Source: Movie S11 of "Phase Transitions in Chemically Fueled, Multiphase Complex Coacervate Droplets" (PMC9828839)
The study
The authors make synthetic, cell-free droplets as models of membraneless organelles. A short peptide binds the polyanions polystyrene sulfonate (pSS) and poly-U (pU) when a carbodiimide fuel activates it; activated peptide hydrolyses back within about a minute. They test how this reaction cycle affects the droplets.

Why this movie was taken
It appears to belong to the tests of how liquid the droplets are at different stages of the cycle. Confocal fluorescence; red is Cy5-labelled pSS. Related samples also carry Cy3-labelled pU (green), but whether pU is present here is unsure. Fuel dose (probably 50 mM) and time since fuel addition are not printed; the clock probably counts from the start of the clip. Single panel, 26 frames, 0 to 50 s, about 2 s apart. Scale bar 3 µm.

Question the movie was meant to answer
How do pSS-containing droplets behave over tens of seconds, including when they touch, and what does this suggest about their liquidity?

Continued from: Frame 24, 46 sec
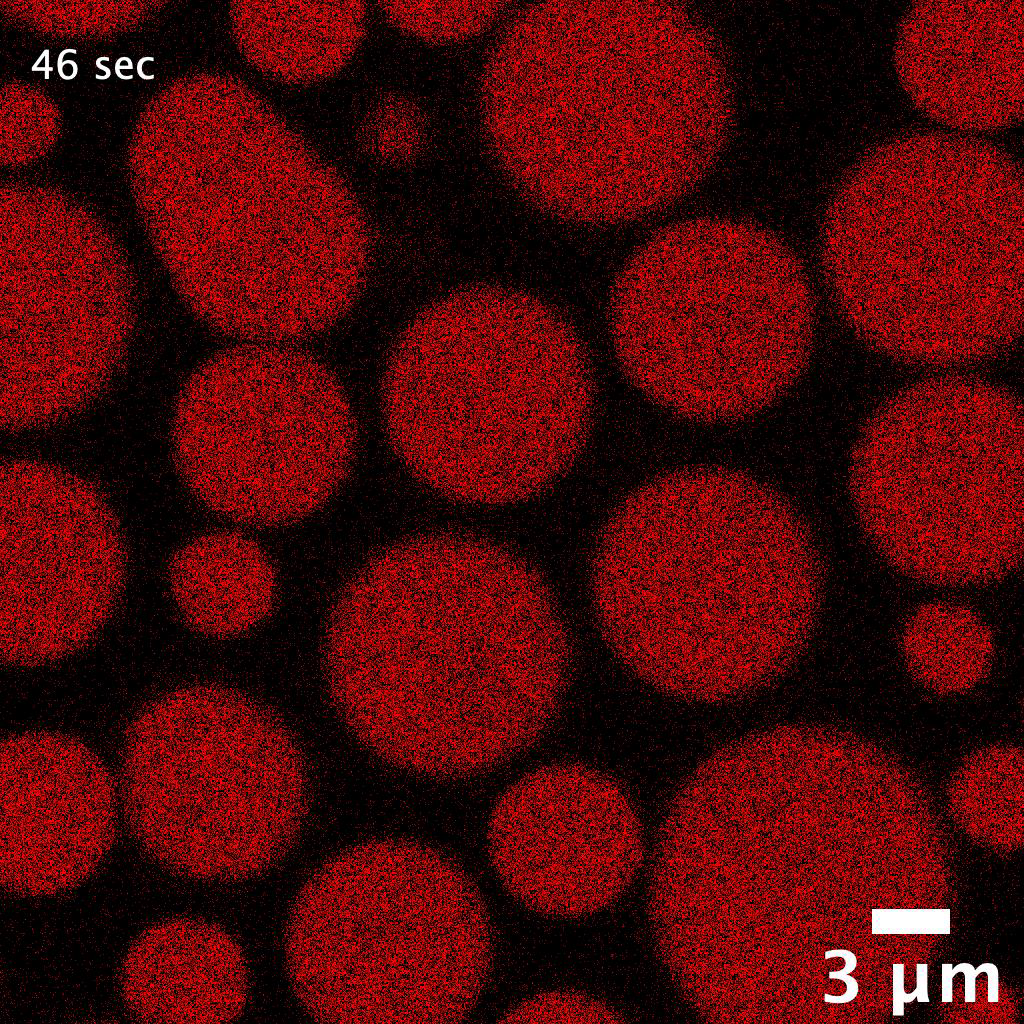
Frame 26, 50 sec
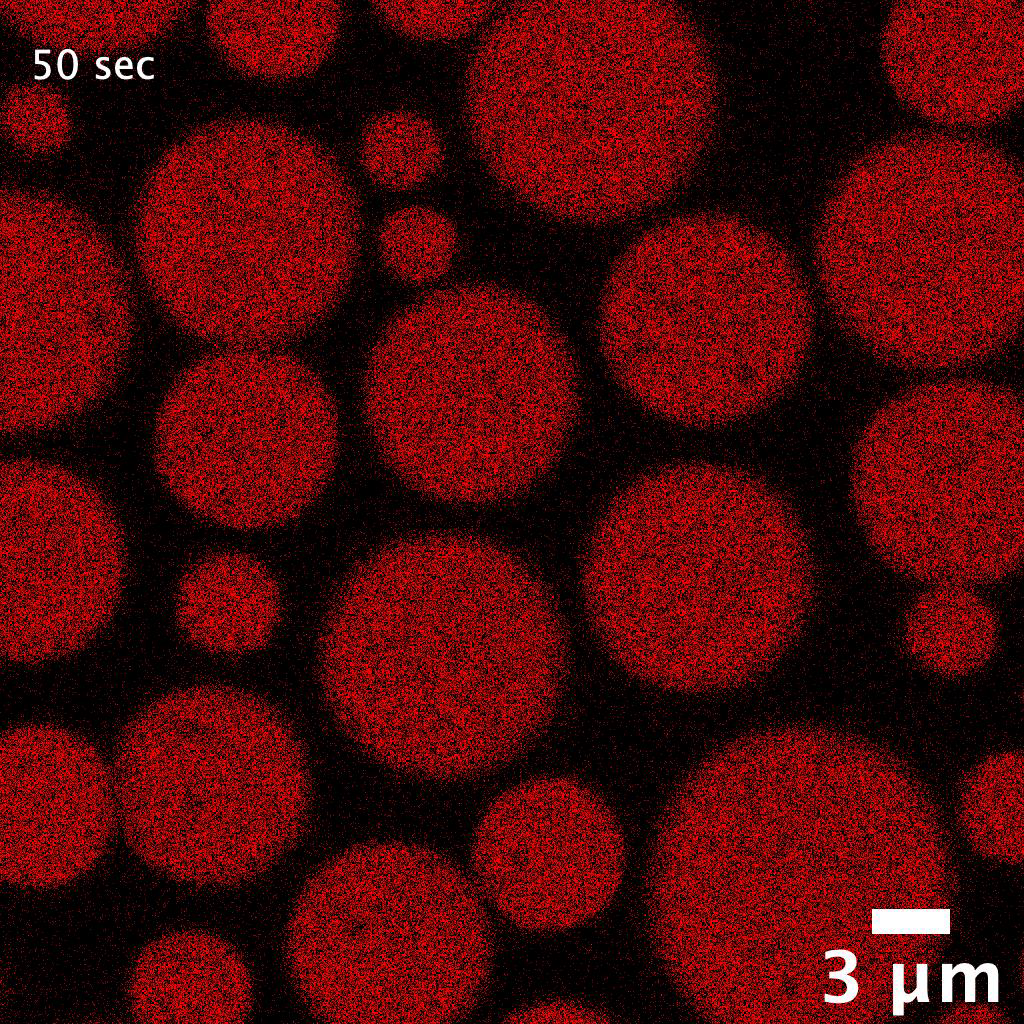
The phase ends the clip still liquid: surface tension takes the upper-left oval from about 11 by 7.5 µm at 46 s to nearly round at 48 s (8.9 by 8.4 µm) and to a sphere about 8.6 µm across by 50 s. That matches the oval's approximate volume, and the speed is close to that of similar-sized mergers 40 s earlier, so peptide–pSS contacts have not detectably slowed their exchange.

No other fusion is clear in these 4 s. The lower-left pair presses together, the lower-central pair closes its gap and a small droplet at right moves up against its larger neighbour, yet all keep separate outlines. Waiting for film drainage remains the likely bottleneck, and fewer, larger droplets leave fewer contacts. Two 3 µm droplets sharpen from blur beside the new sphere, more likely arriving from another plane than nucleating.

Unmerged droplets hold their diameters and Cy5-pSS brightness. Activated peptide therefore probably still suffices to sustain the phase, and the clip ends before any visible dissolution. Fast flow does not itself mean plentiful fuel: in related peptide–pSS droplets, fusion time falls from 1.5 min early in the cycle to under 0.3 min just before dissolution (PMC9400878).

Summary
These membrane-free droplets form when carbodiimide-activated peptide binds Cy5-labelled pSS and the pair separates from water as a coacervate. Hydrolysis should release the peptide within about a minute, so the phase presumably persists because fuel keeps renewing activation. At 0 s pSS is packed into many droplets, mostly 2 to 8 µm across. They then coarsen by coalescence: neighbours wait, fuse, and are rounded by surface tension. Fusions cluster early, producing a two-lobed central body and a lobed mass at lower right by 10 s. The central body is nearly round by 12 s, and the larger mass has become a droplet about 12 µm wide by 22 s. A few droplets also widen abruptly without a visible partner, probably by fusing out of plane. The last clear merger, at upper left, starts by 46 s and gives a sphere about 8.6 µm across by 50 s. By then there are just over half as many droplets. The central droplet stays about 9.2 µm wide from 14 to 50 s, so net dissolution is not visible; in a companion movie, dissolving droplets lose nearly a fifth of their diameter in 50 s while their label brightens.

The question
On contact, the pSS-containing droplets usually wait for a variable time, then fuse and round within about 2 to 6 s, as viscous liquids do. The movie answers clearly that the phase is liquid during the clip. The best evidence is the two-lobed body (10–12 s), the broad-necked upper pair (22–24 s) and the late merger of similar speed (44–50 s), which shows no detectable stiffening. In a companion movie, smaller two-phase droplets (pSS cores, presumably in pU shells) need roughly 40 s to round, though their fuelling may differ. The wider aim is answered only partly: time since fuelling is unknown, decay is not reached, and 2 s sampling limits the viscosity-to-surface-tension ratio to a rough estimate. Stage matters, because related pSS droplets fuse slowly early in the cycle or with more fuel and faster near its end (PMC9400878). Fusion also does not measure pSS diffusion directly, and pU cannot be seen.

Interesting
1. Waiting is decoupled from flow. A pair left of centre stays adjacent but unmerged from 10 to 44 s, yet its upper member fuses with a newly met neighbour by 46 s. Slow film drainage or surface charge could delay fusion; moderately sure, because contact out of plane is unknown. Fast z-stacks at different salt concentrations would test this.

2. Small Cy5-poor pockets appear in several droplets, for example at the left edge at 10 and 38 s, at right at 22 s and at lower left at 44 s. They may be dilute phase trapped during fusion, vacuoles from peptide hydrolysis or, if pU is present, a pU-rich phase. Trapping is slightly favoured: one left-edge pocket persists from about 20 to 40 s without clear growth, whereas vacuoles in a companion movie enlarge as droplets shrink. Low confidence in any one. Cy3-pU imaging, a dilute-phase dye and z-stacks through fuel depletion would separate these.

3. Mergers may trigger others by moving water: at right, a small droplet occupies vacated space between 24 and 26 s. Low confidence, because it may have surfaced from another plane while the droplet it resembles was absorbed. Tracer beads, faster imaging and statistics on fusion timing between neighbours, compared with random timing, would test it.

